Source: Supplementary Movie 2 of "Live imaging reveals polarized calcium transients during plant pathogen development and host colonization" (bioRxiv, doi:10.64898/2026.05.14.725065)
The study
The authors put a genetically encoded calcium sensor, MatryoshCaMP8s, into the oomycete Phytophthora palmivora and film calcium at successive stages of its development and early infection.

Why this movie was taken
It covers the stage just after encystment, when swimming zoospores have shed their flagella and built a wall. Zoospores of the reporter line (probably line #6) were made to encyst by vortexing, placed on glass and imaged at once by confocal microscopy; no drug or plant is mentioned. Four panels: top left jGCaMP8s (grey, brighter when calcium rises); top right mScarlet-I (grey, calcium-insensitive reference); bottom left bright field; bottom right jGCaMP8s/mScarlet-I ratio within a mask (magma colours, dark purple low, yellow high, relative values). The authors compensate mScarlet-I photobleaching computationally before ratio analysis; whether the mScarlet-I panel shown is corrected is not stated. Printed clock 0 to 292 s, about 10 s between distinct images; scale bar 10 µm.

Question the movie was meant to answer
Does the calcium signal in individual new cysts change over about 5 min, and if so, in which cells, when and for how long, and does cell shape change?

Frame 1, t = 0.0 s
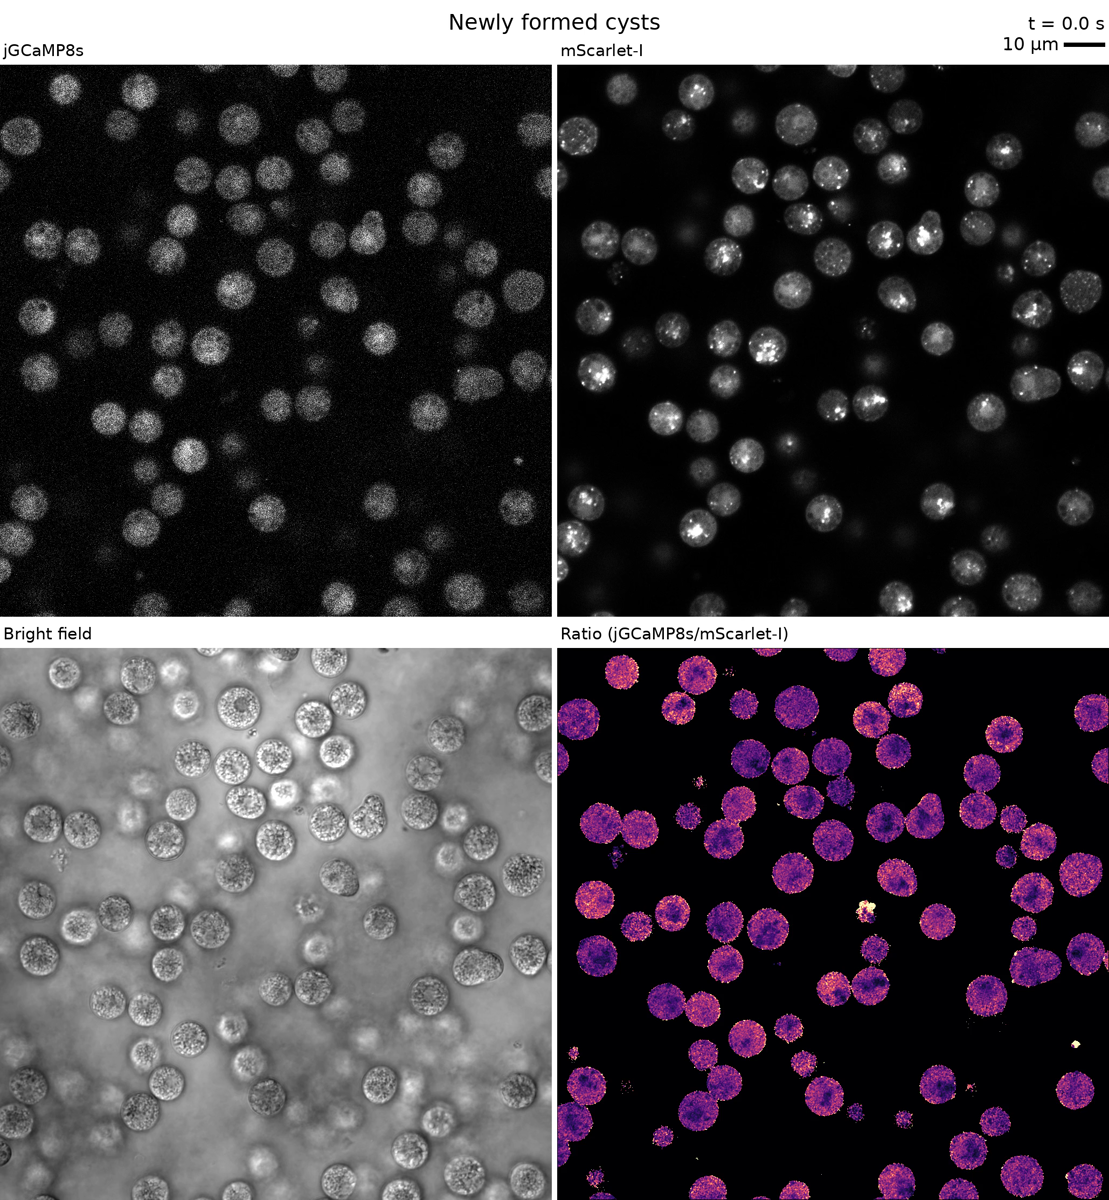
These are young cysts of *Phytophthora palmivora*: single cells that, after vortexing, have stopped swimming, shed their flagella and begun enclosing themselves in a wall. In related oomycetes, encystment involves rapid secretion of adhesive and wall material, and calcium influences both encystment and later germination. Like other eukaryotes, the cells presumably hold cytosolic calcium low by pumping it out or into stores, so opening channels could raise it within seconds. jGCaMP8s brightens when it binds calcium, while mScarlet-I reports sensor amount, so their ratio separates calcium changes from differences in expression or focus. The movie asks whether individual cysts signal spontaneously after the mechanical trigger.

At this moment most cysts sit at a low to moderate ratio, with modest differences between neighbours and no cell clearly flaring. Nearly all are round, roughly 8–10 µm wide and granular, without germ tubes; a few are larger or lobed, perhaps from incomplete cleavage or fusion. Low-ratio patches inside many cysts coincide with bright mScarlet-I clusters, probably acidic or degradative compartments where mScarlet-I outlasts jGCaMP8s fluorescence, rather than calcium-poor cytoplasm. The very high-ratio specks are irregular fragments with little mScarlet-I, so they are not evidence of signalling. One frame cannot distinguish a stable baseline from a phase between transients.

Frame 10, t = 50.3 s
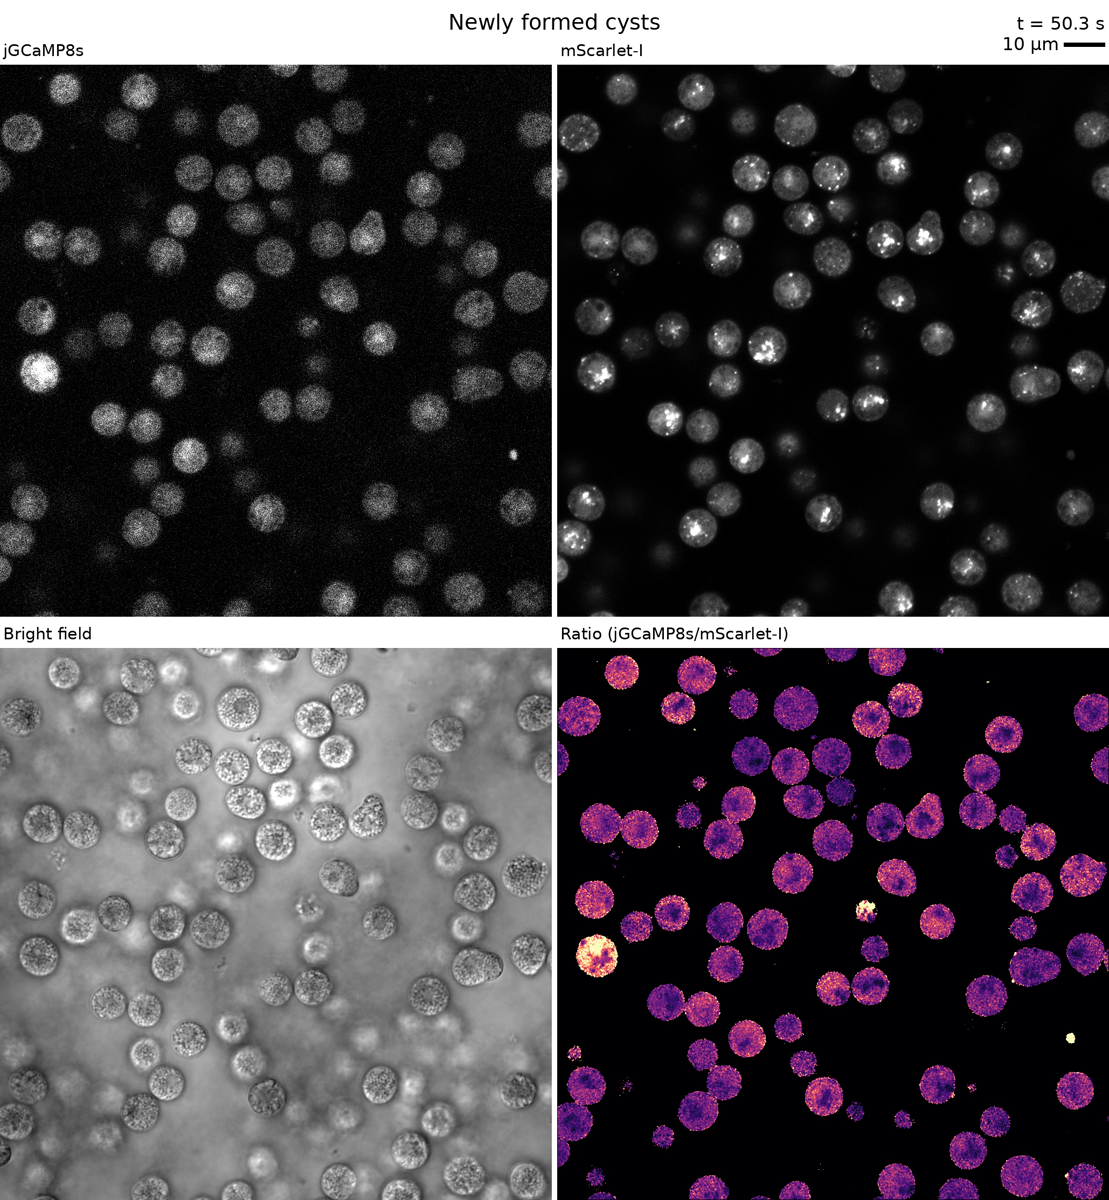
Individual cysts are now firing calcium transients on their own, each at a different time. The large cyst at the right edge goes from baseline to a high jGCaMP8s/mScarlet-I ratio between 10 and 20 s, dips partway at 30 s, is high again at 40 s and is nearly back to baseline by 50 s, so this episode has two peaks about 20 s apart. A smaller cyst near the left edge rises slightly at 40 s and then flares more strongly at 50 s. Its jGCaMP8s more than doubles while its mScarlet-I barely changes, so calcium rose rather than focus or sensor amount.

Each rise fills the cell within one or two 10 s intervals, probably as channels open in the plasma membrane or internal stores; pumps would then restore the low level. The first cyst's recovery argues against a lasting membrane leak. Neighbours stay near baseline, so there is no sign of a spreading signal. The left cyst keeps its shape, but the right-edge cyst does not: it rocks in place and a small bulge stands out from its outer side. Its wall may not yet hold it firmly or stick it to the glass. Low-ratio patches persist over mScarlet-I clusters in the flaring left cyst, supporting the idea that they hold little calcium-responsive sensor.

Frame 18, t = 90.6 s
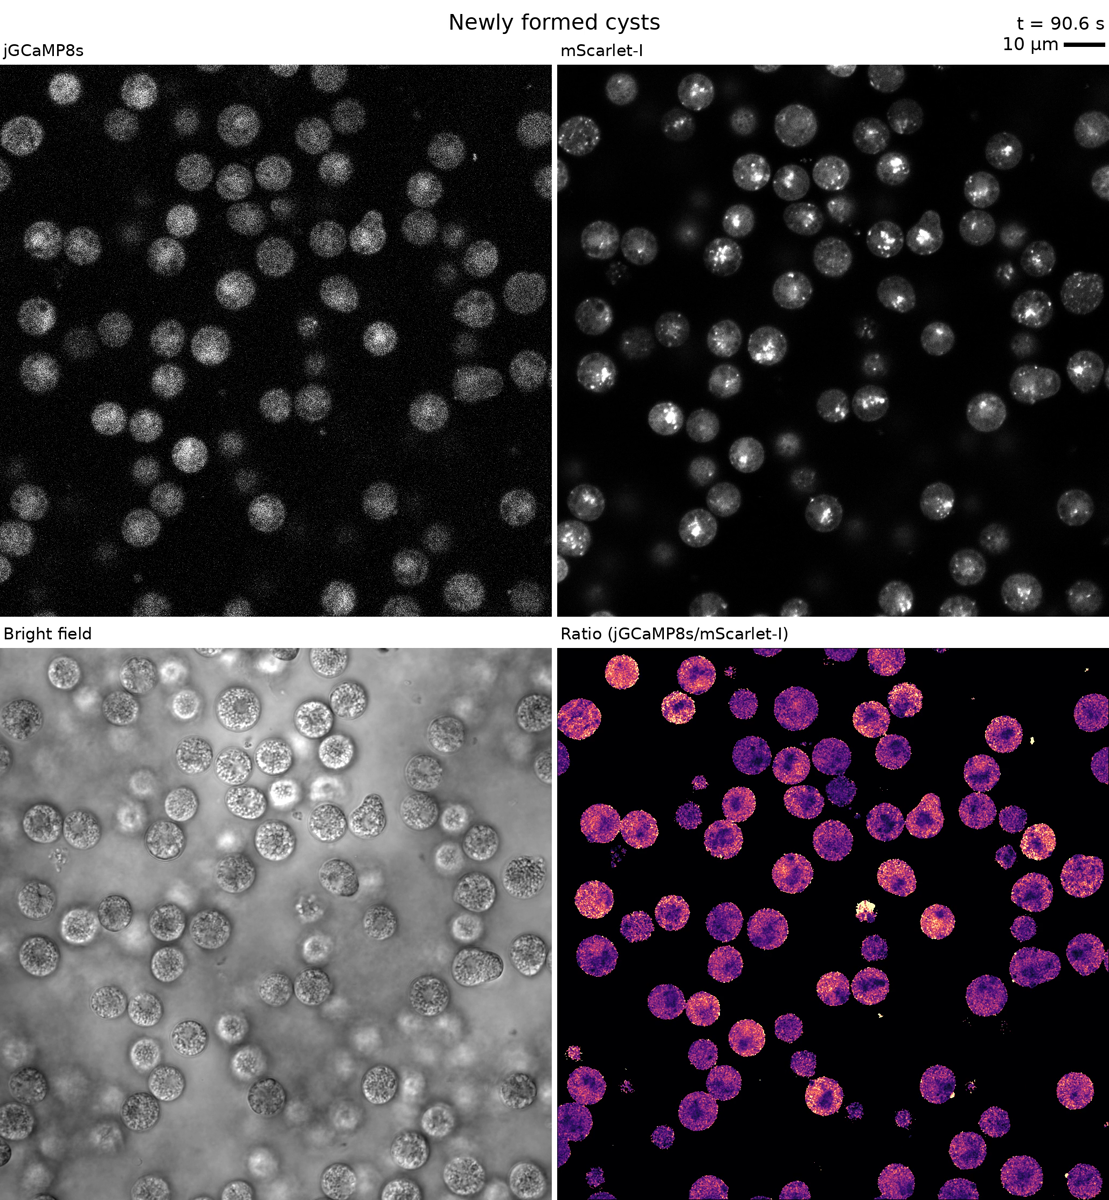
The large cyst at the right edge now fires a second time, so a single young cyst can signal repeatedly. Its jGCaMP8s/mScarlet-I ratio is low at 60 s, high at 70 s, still raised at 80 s and near baseline by 90 s. This episode starts about 50 s after the first, which could reflect stores refilling or channels recovering, but one interval cannot establish a rhythm. The left-hand cyst has already returned to baseline at 60 s and stays low, so its stronger transient was shorter, under 20 s, and cells differ in how long they hold calcium up.

A cyst at the upper left edge rises modestly at 80 s and eases by 90 s, but no neighbour of the right-edge cyst flares with it, supporting cell-autonomous triggering over a shared stimulus. The left-hand cyst keeps its outline. The right-edge cyst keeps shifting, with a notch now separating the bulge from the main body; the upper left-edge cyst also rocks, so both are probably held only loosely. Inside a few others, mScarlet-I clusters appear or brighten, with low-ratio patches emerging over them, probably as compartments move into the focal plane or gather there; the wall-bound cells remain internally active without cytosolic calcium falling there.

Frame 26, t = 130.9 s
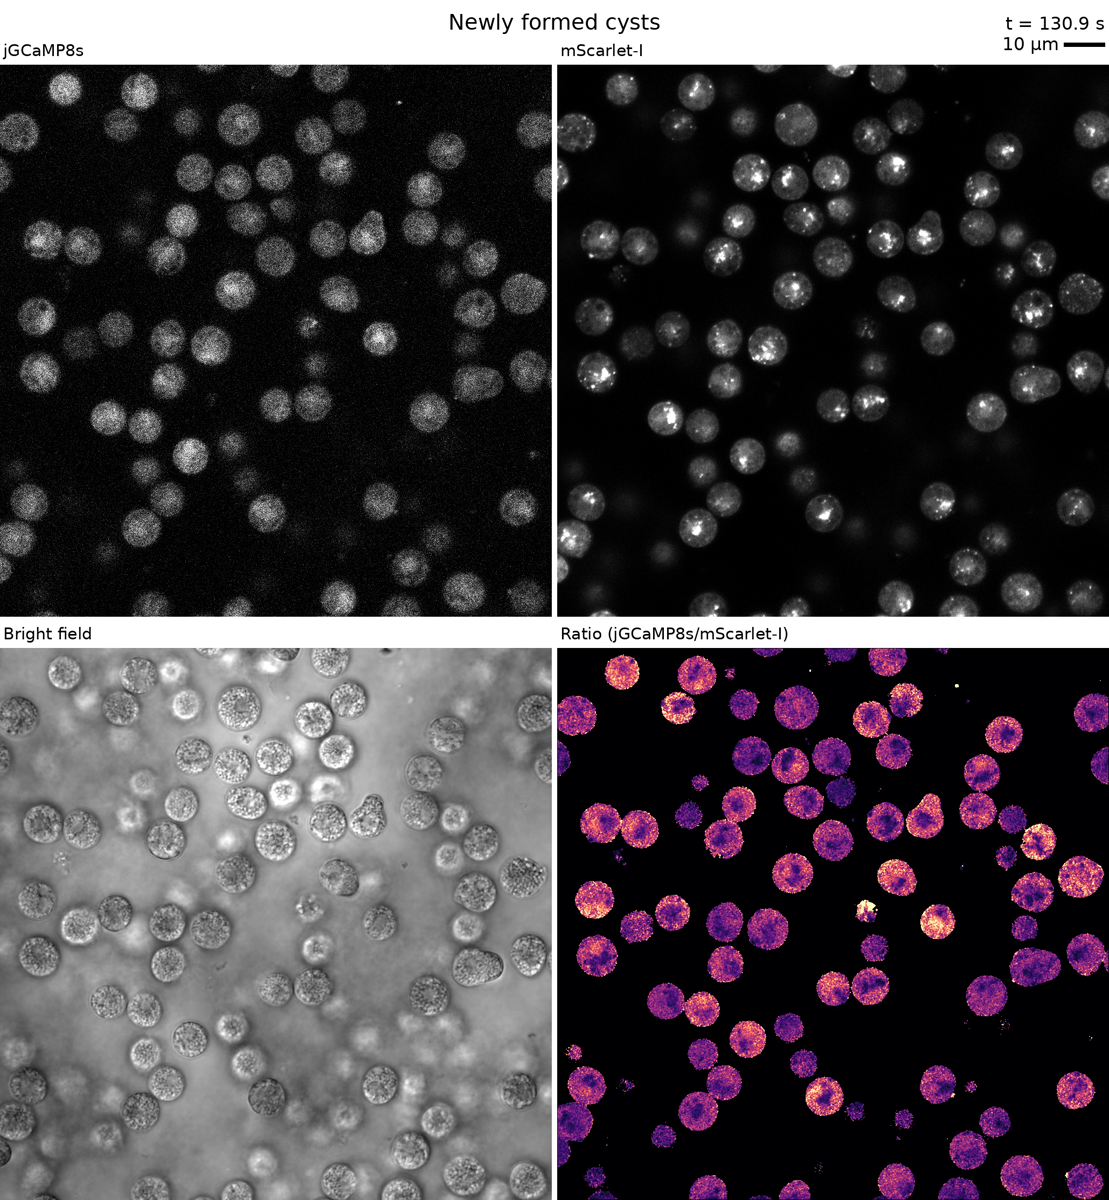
The large cyst at the right edge fires a third time. Its jGCaMP8s/mScarlet-I ratio is near baseline at 100 s, slightly raised at 110 s, high throughout the cell at 120 s and already falling by 130 s. Its jGCaMP8s brightens without a matching mScarlet-I change, so calcium rose. The three episodes start about 50 s apart, which hints at a rhythm, but the first had two peaks and one image every 10 s samples this coarsely. A slow recovery step, such as store refilling or channel reactivation, could set the interval; the movie cannot tell which.

No immediate neighbour flares with it, so the trigger probably lies within this cell. A round cyst higher on the right gives a weak pulse at 130 s, its jGCaMP8s up about 16% without more mScarlet-I, so small calcium rises occur beside the strong ones. The centre-right cyst keeps climbing slowly, mainly because its mScarlet-I has fallen by about a quarter since the start while jGCaMP8s has gained about a tenth; this is weak evidence of a calcium rise. The firing cyst's bulge again juts from its outer side, pulling the outline into a blunt point, but it does not grow into a germ tube.

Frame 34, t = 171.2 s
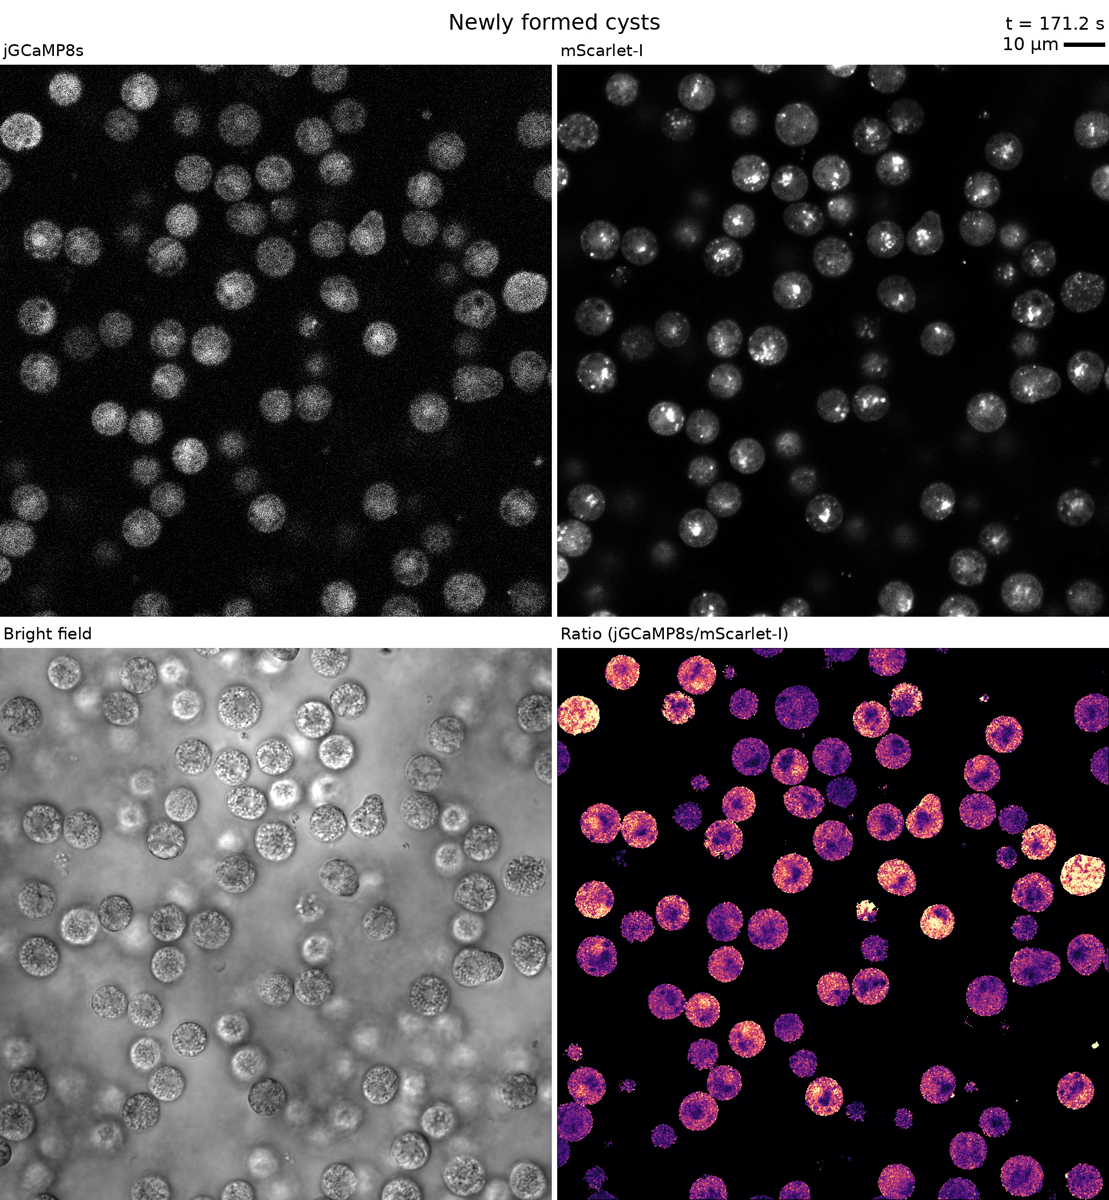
More transients appear, and each has its own time course. The cyst in the middle of the left edge flares again at 141 s and is nearly back to baseline by 151 s. This is the same cell that fired at 50 s, so a second cyst can repeat, here after about 90 s. The large round cyst near the top rises slightly at 141 s, stays high at 151 and 161 s, then drops by 171 s to a ratio about a fifth below its 131 s level, perhaps because calcium extrusion briefly overshoots. Its bright centre already held more sensor before the flare and rises about twofold like the rest of the cell, so it is not clear evidence of a separate nuclear signal.

The large right-edge cyst rises at 151 s about as high as in its earlier peaks, dips slightly, and reaches its strongest level so far at 171 s. Peaks only 20 s apart do not fit a simple 50 s rhythm. The upper left-edge cyst fires in that same frame, but quiet cells lie between them, so coincidence is likelier than a spreading signal. mScarlet-I does not rise to match. The left-edge and top cysts signal without changing outline, so calcium rises need no shape change, although the two cysts firing at 171 s are both rocking.

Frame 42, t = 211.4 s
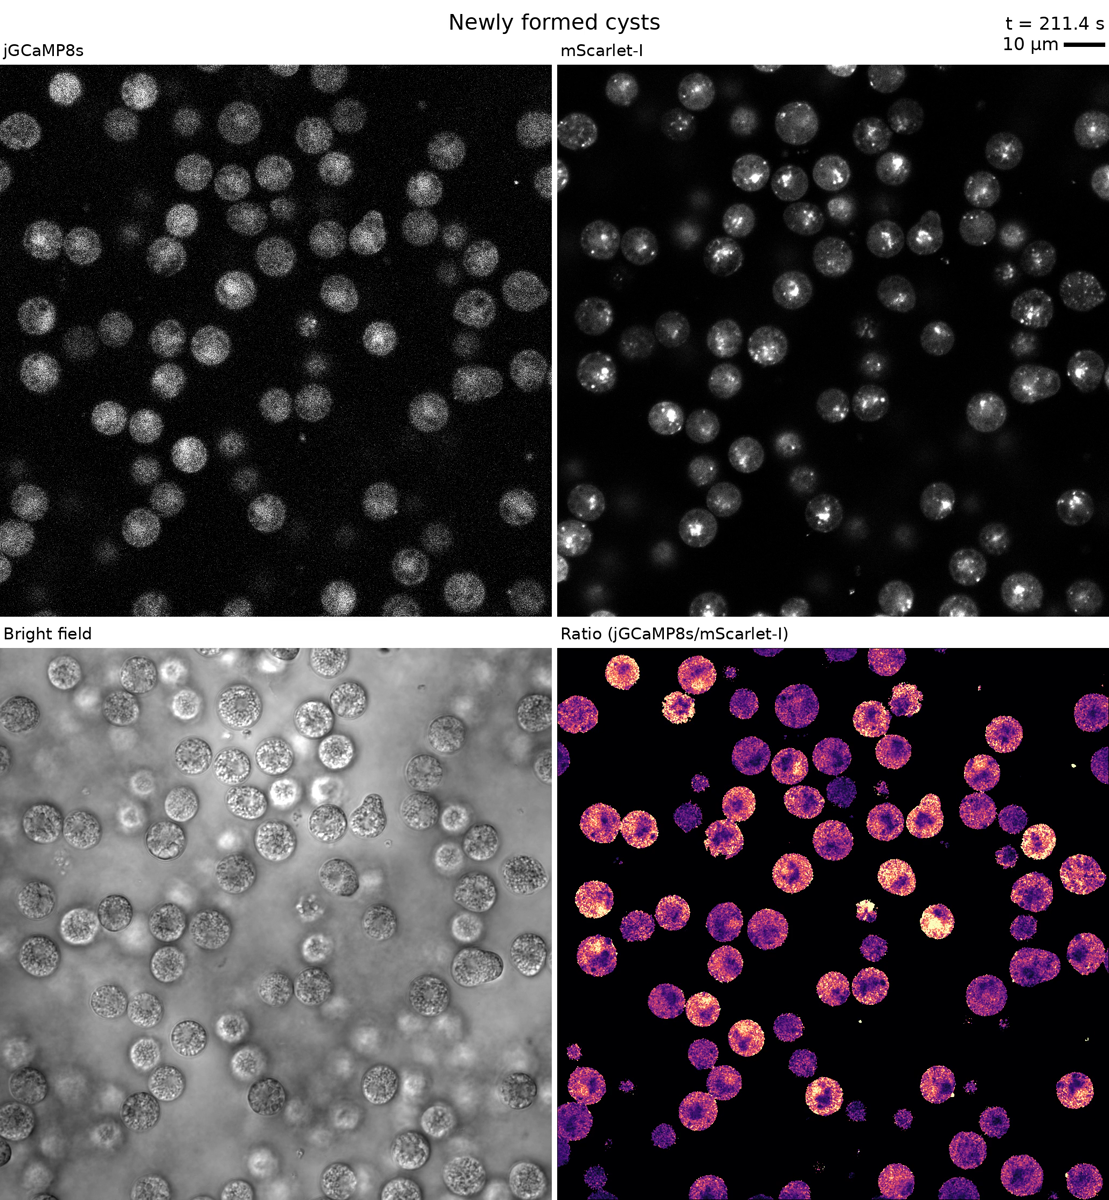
Calcium falls quickly in two cysts, and one of them fires again within 20 s. The large right-edge cyst drops sharply from its 171 s peak by 181 s, while the upper left-edge cyst falls more gradually and reaches baseline by 191 s, presumably as pumps clear calcium. The right-edge cyst is high again at 191 s, with jGCaMP8s as bright as in its 70 and 120 s peaks, then eases at 201 s and is low by 211 s. Its peaks are now spaced irregularly, about 20 to 50 s apart, so its firing looks repetitive rather than clocked. A neighbour just above it gives a weak pulse at 181 s, when the right-edge cyst is already low, so nothing suggests one drives the other.

The large cyst near the top stays low, so its signal has not repeated. Many cysts drift slowly upward, mostly because diffuse mScarlet-I fades; in the centre-right cyst it has fallen by about a third while jGCaMP8s gained little. A small cyst near the top-left corner is different: its jGCaMP8s has risen by nearly half with no loss of mScarlet-I, making it the best candidate for a slow rise in resting calcium. The right-edge cyst's bulge has shifted round to face outward, so the cell may be turning or deforming; no germ tube appears.

